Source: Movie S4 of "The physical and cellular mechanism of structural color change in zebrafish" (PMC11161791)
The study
The authors use scales isolated from wild-type adult zebrafish to study iridophores, cells whose colour comes from light reflected by arrays of membrane-enclosed guanine crystals. They ask how the cell's machinery changes this colour when the stress hormone norepinephrine is added.

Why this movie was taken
It is the baseline live view of crystals in an otherwise untreated iridophore, for comparison with drug-treated or hormone-treated cells. Crystals are labelled with the fluorescent dye JF549 (azetidinyl rhodamine), which stains them most intensely at their free ends. Live imaging was by Zeiss Airyscan confocal (40x water objective). Single panel, greyscale; the display appears inverted, so darker would mean more dye. 50 frames; the printed clock runs from 00:00 to 11:26, apparently min:s (about 14 s per frame), though the units are not stated. Scale bar 5 µm. No treatment label is printed in the frames; the untreated condition is taken from the text and the file order.

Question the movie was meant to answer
How are the crystals arranged in a living, untreated iridophore, and do they move over time; if so, how and how far?

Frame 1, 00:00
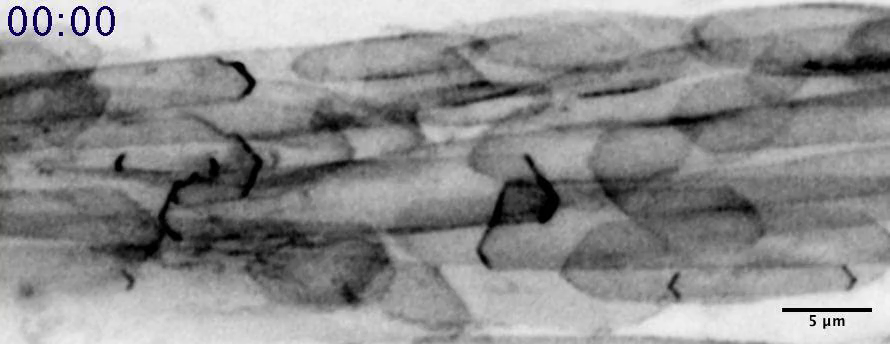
The iridophore makes its colour with thin guanine crystals, each held in its own membrane-bound compartment (an iridosome) and stacked with layers of cytoplasm between them. Light reflected from successive crystals interferes, so reflected wavelength depends on crystal thickness, spacing and tilt. In other fish iridophores, stress signals such as norepinephrine shift the colour by changing spacing or tilt. Here the hormone is absent, and the question is whether the crystals sit still or already move.

At the start, this cell's crystals form an ordered but not rigidly regular array. They are elongated plates, about 1–4 µm wide and from about 5 µm to well over 10 µm long, nearly all aligned along one axis. In the larval zebrafish eye, crystals are smaller, about 4.6 by 1.8 µm at three days (PMC12464799). Their faces overlap like shingles, and the stain deepens where they cross, as expected if signal adds through stacked plates. Most show broad faces, while some narrow dark streaks are probably plates or edges seen more nearly side-on.

JF549 marks some ends strongly, as angular chevrons that probably follow the crystals' faceted tips. Many other ends are rounded and faint, perhaps because neighbours cover them or because they lie out of focus. These chevrons will serve as landmarks: sliding should shift them lengthwise, and tilting should change the apparent width of the plates. One frame cannot show motion.

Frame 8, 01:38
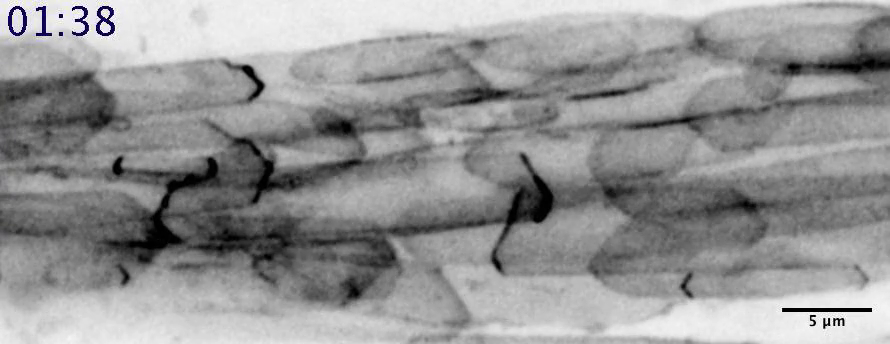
The iridophore's crystals slide past one another along their shared long axis even without hormone. The narrow plate at the lower edge, marked by JF549 at both tips, shifts about 0.7 µm with its 9.8 µm length unchanged, so it moves as a rigid body rather than growing or dissolving. The rounded plate overlapping it goes the same way by about 1.6 µm, half of that in a quicker step between 00:56 and 01:24.

In the central pair, the lower tip advances about 0.75 µm while the bold tip of the upper plate retreats about 0.25 µm, so their overlap shrinks by about 1 µm. The angular chevron beside the short plate retreats by the same amount at the same times, and continuous edges join it to the bold tip. These two tips are therefore probably the opposite ends of one plate about 21.5 µm long. The uppermost and rounded chevrons each advance about 0.5 µm, while the short plate wavers by about 0.2 µm and returns. Such unequal, partly opposed motion rules out drift of the whole sample and fits plates carried individually, probably by cytoskeletal motors, though local cytoplasmic flow remains possible.

Most plates keep their width, so sliding dominates. One thin profile above the central pair becomes a broader oval, suggesting tilt or a change in focal depth.

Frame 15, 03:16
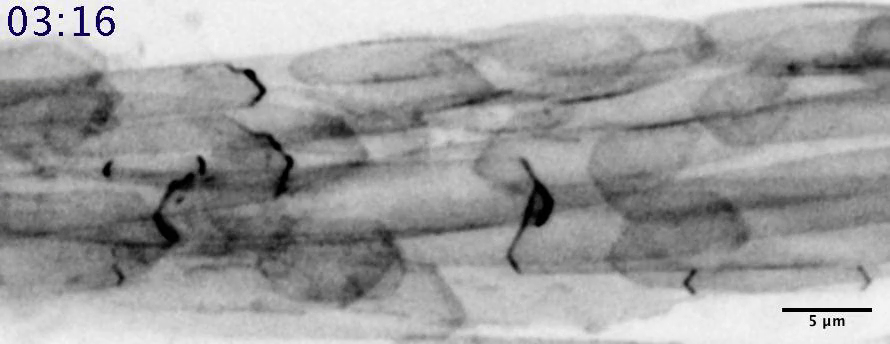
Without hormone, the crystals keep sliding in brief steps separated by pauses, and direction differs between neighbours. The plate behind the rounded chevron nearest the short plate creeps until 02:20, then advances about 0.8 µm by 02:48 and slips back slightly. The short plate, nearly still until then, moves about 0.5 µm the opposite way by 03:16, with its 5 µm length preserved. The angular chevron beneath it stays put, so stationary and moving plates lie within a few micrometres.

In the central pair, the lower tip moves about 0.9 µm while the other barely shifts, reducing their overlap further. The large rounded plates above the narrow lower-edge plate lose about 2 µm of overlap, most of it after 02:20, because their ends travel apart: one advances about 1.1 µm while the other draws back about 0.9 µm.

Pauses, steps and opposed travel fit intermittent pulling by motors on microtubules of mixed polarity, probably dynein or kinesin, better than a common flow, but neither motors nor tracks are visible. Such movements could locally reshuffle the reflecting stack without changing plate alignment.

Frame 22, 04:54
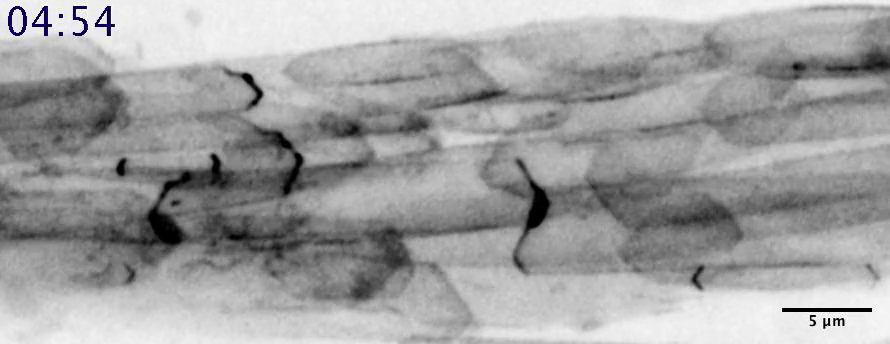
Untreated crystals can reverse direction. The short plate, which last backed away from its neighbours' line of advance, now goes the other way by about 0.8 µm. Most of this is done by 03:44, after which the plate stalls, its length unchanged. The rounded chevron beside it only creeps, about 0.5 µm the same way, while the small tip below waits until after 04:26 to cover a similar distance. The angular chevron between them barely moves.

The narrow lower-edge plate also creeps this way, about 0.4 µm. This shared bias weakens the case for mixed-polarity tracks and leaves room for slow local flow or cytoskeletal deformation. Yet the staggered starts and the plates that hold back still favour individual pulling, with reversal perhaps reflecting competing motors.

The gap between the crossed ends of the central pair closes by 04:12, consistent with a further loss of overlap. Rounded ends emerging beyond the rounded chevron could be sliding, tilt or a focal change. Overall alignment persists.

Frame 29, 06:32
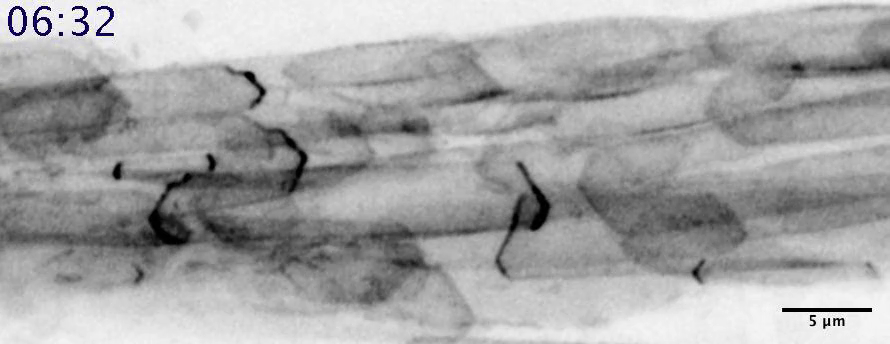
The untreated iridophore now partly restores overlap between crystals it had been separating. In the central pair, the lower plate drifts back slowly until about 05:50, then slides faster, for about 1 µm in all toward the short plate. Its partner's chevron barely moves, so the ends cross again and the gap between them reopens. The overlap of the large rounded plates above the narrow lower-edge plate still shrinks until about 05:22, then begins to grow as one end advances about 0.4 µm.

The short plate makes a quick out-and-back trip: it runs about 0.7 µm away from the central pair between 05:22 and 05:50, then regains about 0.4 µm by 06:32, its length unchanged. Just below the central pair, a rounded plate end travels about 0.8 µm opposite to the lower central plate, at a steady creep, and the small tip farther along moves about 0.5 µm with it. Opposed travel a few micrometres apart weakens the shared flow I left open earlier and supports separately pulled plates, probably by opposing motors, though shear remains possible.

The narrow lower-edge plate hardly shifts. Some plates thus shuttle back and forth, but the rounded chevron has by now advanced about 2.5 µm from its starting place, so baseline motion also rearranges neighbours.

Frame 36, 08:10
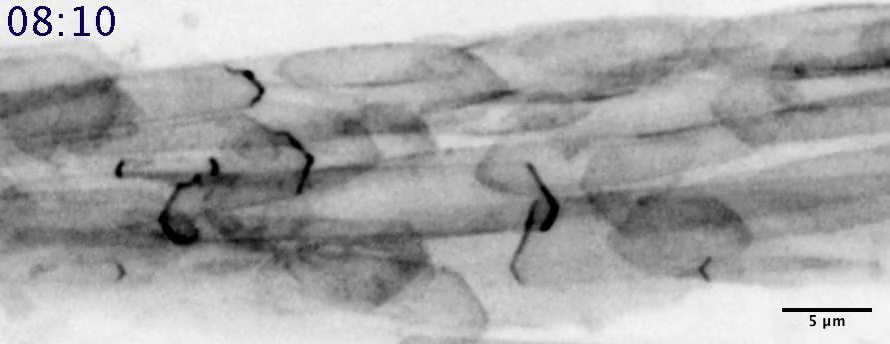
In the untreated iridophore, overlapping crystals now move together for a time, which fits less well with fully independent pulling. The upper plate of the central pair, which appears to have the angular chevron at one end and the bold tip at the other, slides about 0.5 µm away from the short plate, nearly all of it between 07:00 and 07:28. The two tips are thus one crystal moving rigidly, not two that agree. Its partner does agree: the lower plate goes about 0.4 µm the same way in that half minute and 0.8 µm over the interval, undoing most of its last advance, so their overlap shrinks only slightly. The outer rounded end below the pair also moves about 0.8 µm this way, 0.3 µm of it in the same half minute.

The short plate and the uppermost chevron stay almost fixed, so this is not sample drift. I dismissed shared movement too readily: coupling between overlapping plates, local cytoskeletal deformation or flow could carry a group. Individual transport probably also persists, since the small tip near the lower margin jumps about 1 µm the opposite way between 07:42 and 07:56, at least 0.07 µm/s if it is the same tip.

Overlap between the large rounded plates grows until about 07:28 as one end advances about 0.5 µm, then starts to shrink as that end turns back.

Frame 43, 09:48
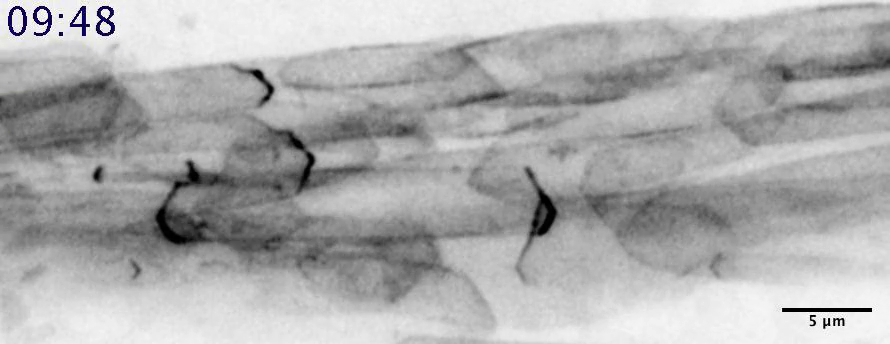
The untreated iridophore returns to plate-by-plate movement, so the grouped shift just seen does not reflect a lasting link between crystals. The short plate first edges slightly toward the central pair, then turns back and runs about 1 µm the other way after 09:20, with its length preserved. Its near tip comes to lie over the upper arm of the angular chevron, which barely moves, so this plate slides past the long central plate without visibly dragging it.

The small tip below the short plate goes about 0.9 µm the opposite way, over half of it by 08:38, and the uppermost chevron advances about 0.5 µm between 08:38 and 09:20. The large rounded plates lose over 1 µm of overlap, fastest between 08:52 and 09:20. One end draws back about 0.7 µm over the interval, while the opposing end and the tip of the narrow lower-edge plate beneath each advance by a similar distance the other way.

Staggered, opposed runs again favour local pulling, probably by motors, over one common flow. In other systems, purified dynein and kinesin on one vesicle suffice to produce runs, pauses and reversals (PMC10662051). The short plate's tips also change shape, perhaps through slight tilt or defocus.

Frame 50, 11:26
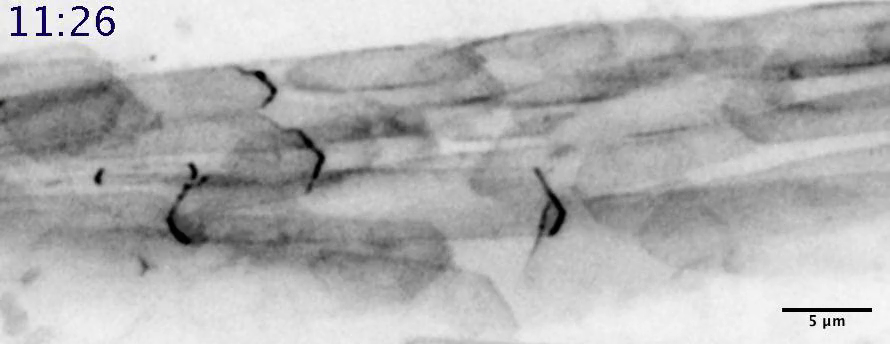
A loose group of crystals in the untreated iridophore creeps the same way again, away from the short plate, so the grouped movement of 08:10 recurs and was not a one-off. The long central plate, with the angular chevron and bold tip at its ends, slides gradually by about 0.5 µm, and its lower partner by a similar distance. The rounded chevron also advances about 0.5 µm, mostly after 10:44. Below the pair, one rounded end moves about 0.6 µm, largely before 10:30, and its neighbour over 1 µm, largely after.

The short plate does not join them. It makes a further trip of about 0.4 µm the opposite way by 11:12 and springs back by 11:26, while the angular chevron slides past its near tip. The uppermost chevron hardly moves. That excludes drift and suggests a regional pull, perhaps cytoskeletal deformation, flow or coupling between plates, added to motor-driven steps. Stain along the lower edge drops by nearly a third while the upper plates hold theirs, so the lower central tip probably leaves focus or tilts rather than simply bleaching.

Over eleven minutes, baseline motion is thus slow sliding, mostly about 0.5–1.5 µm per run. The short plate repeatedly reverses, whereas the rounded chevron has travelled about 3.5 µm one way. Plate alignment is preserved; the motors remain unseen.

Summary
The iridophore makes colour by interference of light between stacked guanine crystals, so plate thickness, spacing and tilt set the hue. Its crystals form an aligned, shingled array of plates from about 5 µm to over 20 µm long; the angular chevron and the bold central tip keep step throughout and are probably the two ends of one 21.5 µm plate. The plates slide along their shared axis throughout, mostly in runs of about 0.5–1.5 µm separated by pauses. The central pair loses overlap until 04:54, partly regains it by 06:32 and loses more by 11:26. The short plate repeatedly reverses, its length preserved. The rounded chevron beside it instead keeps advancing, about 3.5 µm in all, so some neighbour relations change while alignment persists. Around 07:00–07:28, and less tightly near the end, overlapping plates moved together while others stayed put. Individually pulled plates, probably motor-driven, plus coupling between plates or regional deformation or flow would explain both patterns. Motors and tracks are unseen here. In the companion nocodazole movie (S5), where microtubules are depolymerised, tracked features shift typically by about 0.05 µm in nine minutes, against about 1.5 µm here, so the motion depends on microtubules. Stain fades by about 30% over most of the cell, probably bleaching, and by about 60% at the lower edge, where defocus or tilt probably adds.

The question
The movie partly answers the question. Arrangement and sliding are clear: crystals are aligned and overlapping, and they move without hormone. Comparing 00:00, 04:54 and 06:32 shows the central pair's overlap shrinking and recovering; 08:10 to 11:26 shows the short plate and angular chevron moving past each other. Net travel ranges from under 1 µm (long central plate) and about 1 µm (short plate, uppermost chevron) to about 2.5–3 µm (lower central tip, narrow lower-edge plate) and 3.5 µm (rounded chevron). The fastest visible steps average 0.04–0.07 µm/s, but 14 s sampling could hide quicker ones. Tilt and spacing cannot be measured in a single focal view, and neither the driving force nor any colour change is shown. This is one cell, with its untreated status inferred.

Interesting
1. The short plate reverses, while the rounded chevron beside it travels about 3.5 µm one way. Neighbouring iridosomes may carry different motor sets or attach to tracks differently; opposing dynein and kinesin alone can produce runs, pauses and reversals on vesicles (PMC10662051). I am confident of the motion, not the cause. Tracking crystals with labelled microtubules of known polarity, then inhibiting dynein or kinesin, would test this.

2. Overlapping plates move in groups at 08:10 and 11:26, and most tracked ends shift the same net way. The short plate's opposite net shift argues against sample drift. Coupling between plates, cytoskeletal deformation or flow could move a region. Confidence is moderate, since two of the tips in the group probably belong to one crystal. Correlating crystal motion with tracer beads or labelled actin, with and without actomyosin inhibition, would separate these.

3. The array also shifts sideways: the cell's upper margin moves inward about 0.6 µm and the narrow lower-edge plate about 1.3 µm toward the cell's midline, as the lower edge fades. The cell may be narrowing or rolling about its long axis, or focus may be changing. Confidence is low. Fast z-stacks with a membrane marker and crystal reflectance would distinguish these.

